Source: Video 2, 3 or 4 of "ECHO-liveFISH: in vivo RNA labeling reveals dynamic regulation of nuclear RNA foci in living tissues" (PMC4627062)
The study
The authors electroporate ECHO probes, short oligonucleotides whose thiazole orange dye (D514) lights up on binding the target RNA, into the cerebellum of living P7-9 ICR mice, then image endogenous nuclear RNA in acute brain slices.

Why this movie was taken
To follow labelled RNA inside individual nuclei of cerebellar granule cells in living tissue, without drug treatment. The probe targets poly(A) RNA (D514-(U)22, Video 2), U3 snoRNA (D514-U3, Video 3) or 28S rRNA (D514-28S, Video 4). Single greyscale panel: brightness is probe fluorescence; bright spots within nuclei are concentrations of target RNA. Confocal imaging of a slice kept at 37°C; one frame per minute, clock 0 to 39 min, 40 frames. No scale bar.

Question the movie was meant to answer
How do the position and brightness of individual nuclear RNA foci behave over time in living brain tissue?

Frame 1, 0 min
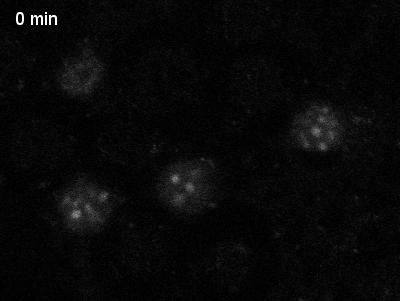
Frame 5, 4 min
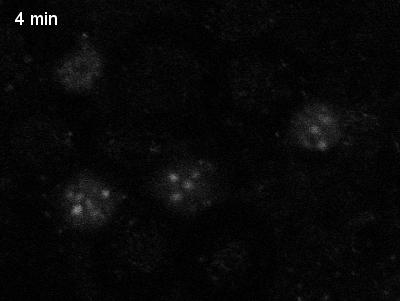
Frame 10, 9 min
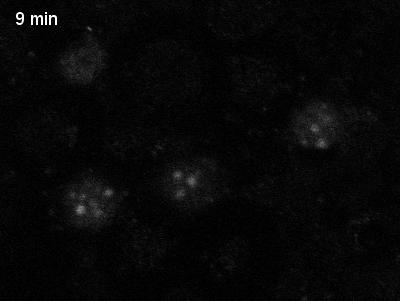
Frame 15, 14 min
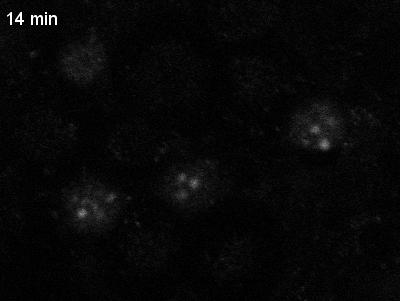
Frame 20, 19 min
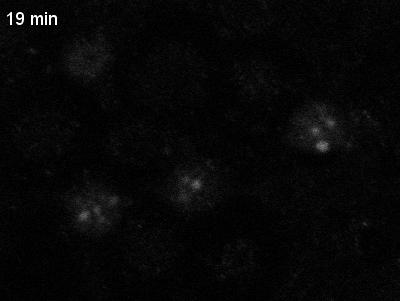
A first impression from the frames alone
Slow creep, fast reversal, slow creep back: a sawtooth of nuclear travel and rotation. Seen: the 19-20 min step does not start from rest. Judged by eye on the close-ups, the brightest body creeps toward the central nucleus by roughly a seventh of a nuclear diameter from 0 to 19 min. Over the same time the line from the brightest to the edge body turns slowly, from about 35 to about 27 degrees. In one minute the nucleus then moves back the other way and turns about 25 degrees in the opposite sense. From about 32 min it creeps again in the original direction and with the original sense of turn. The notes describe only the step and its partial return. Inference: slow loading with sudden release (stick-slip against an adhesion or cage), or alternating dominance of opposed motors, would give this asymmetry. Known from other work: granule-cell nuclei move back and forth and rotate under dynein and kinesin-1 (PMC11310688). Only one cycle is seen, in one cell.

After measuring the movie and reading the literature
One nucleus jolts, rolls, then partly returns
In living mouse brain tissue, 1 of 11 granule-cell nuclei whose internal pattern was tracked suddenly shifted and turned and then came partway back, but the slow lead-up that would make this a sawtooth is mostly drift shared with its nearest neighbours.

A granule-cell nucleus was said to creep slowly toward its central neighbour, snap back with a turn, and creep again: a sawtooth suggesting stick-slip or duelling motors. The cause cannot be tested in this movie, and half of the description survives.

The snap is real, once, in 1 of 11 nuclei whose pattern was tracked across three slice movies. Between 19 and 20 min the nucleus moves 8.8 px from the central nucleus, about a fifth of its diameter. Nine of nine other features, six of them faint cells or tissue patches, show no comparable step. Two pairs of RNA bodies turn by 28 degrees with spacing kept, and whole-pattern registration gives 23-28 degrees. An artificial 25-degree turn was recovered. Some bodies leave the focal plane, so the full three-dimensional turn is unknown.

The return is real too. From about 30 min the nucleus comes back at 1.8 px/min and turns the other way by about 20 degrees, stopping short of its initial state.

The slow loading is mostly drift. The brightest body moves right, but so do the central and upper-left nuclei, at nearly the same rate. Distance to the central nucleus changes by about 1 px, where the claim needs about 6. Against the far-right nucleus there is an approach of 5.9 px, but the central nucleus makes the same approach, 6.4 px. About 4 px of vertical residual and a turn of 4-9 degrees remain, near the scatter of steady nuclei, so absolute rest is not shown. The 'one-minute' phase is also too simple: outward motion slows and continues to 30 min at 1.7 px/min, no faster than the return.

Ordinary nuclear or soma motility is the simplest cause, by inference. Granule-cell nuclei are reported to step backward often and to rotate, through dynein and kinesin-1; fast-then-slow shifts occur in photoreceptors. A push from an unseen process or another depth remains possible.

The source paper calls nuclear structures stable with little movement. Its plotted U3 nucleus matches the right-hand nucleus of this movie, which hardly turns; the mobile one is not shown. Figs 5 and 6 show fixed-tissue migration and snapshots, not this event. This does not contradict foci being fixed within the nucleus.

Overall: a genuine nuclear jolt with partial recovery in one cell, of a known kind, and no support for stick-slip.

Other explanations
1. Stick-slip or loading then release. For: abrupt onset; small slow turn of opposite sense beforehand. Against: no measurable approach to the named neighbour before the step; the fast phase decays and its tail (1.7 px/min) equals the return speed (1.8). Needs repeated cycles: one partial cycle seen. About 7%.

2. Passive shove by local tissue. For: tissue drift is non-uniform; the faint cell on the left moves left by 2-3 px per 4 min from about 16 min. Against: that drift is gradual and no resolved neighbour, labelled or faint, steps at 20 min. A push by an unseen process or from another depth cannot be tested. About 18%.

3. Slice, stage or focus jump. For: shared 2-3 px frame jitter; bodies leave focus in this nucleus. Against: the other nuclei keep position and pattern. Under 3% for the step. Shared drift is the preferred account of the early creep.

4. Tracking error from bodies changing plane. Against: two body pairs give +28 degrees with spacing kept and registration agrees. About 5%; the true 3D rotation is unknown.

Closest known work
Nearest: PMC11310688 (passages opened). Mouse cerebellar granule-cell nuclei move forward with frequent backward steps, rotations over 10 degrees are counted, and dynein, kinesin-1 and Nesprin-2 are needed. Same: cell type, back-and-forth, rotation. Differs: organotypic and reaggregate cultures. Left as new: only the time course of one coupled step, roll and partial return in an acute slice.

PMC8356022 (passages opened): mouse rod nuclei make fast dynein-driven shifts, then slow, probably passive return. Differs: retina; no rotation in the passages read.

PMC3972233 (passages opened): oscillating nuclei in glioma cells on micropatterns. Differs: cell type and confinement.

PMC4289176 (passages opened): saltatory two-stroke movement of granule neurons. Differs: no roll with return in the passages read.

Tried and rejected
A threshold-based nuclear outline was unstable and was replaced by pattern registration. The edge-body tracker lost its target after the step; later angles come from a search seeded by eye, and the edge body's identity is doubtful from about 22 to 34 min, so block registration was the check. The first rotation search on the other movies failed to vary the angle (starting at zero) and was redone; the synthetic test was run in that first version, with its coarse angle grid. A check computed nothing. The apparent 25-degree jump in the 28S movie was rejected because the nucleus had faded. Block comparison of the central and right nuclei over 0-19 min had weak pattern match (NCC 0.70 and 0.76), so their small angles there are less secure.

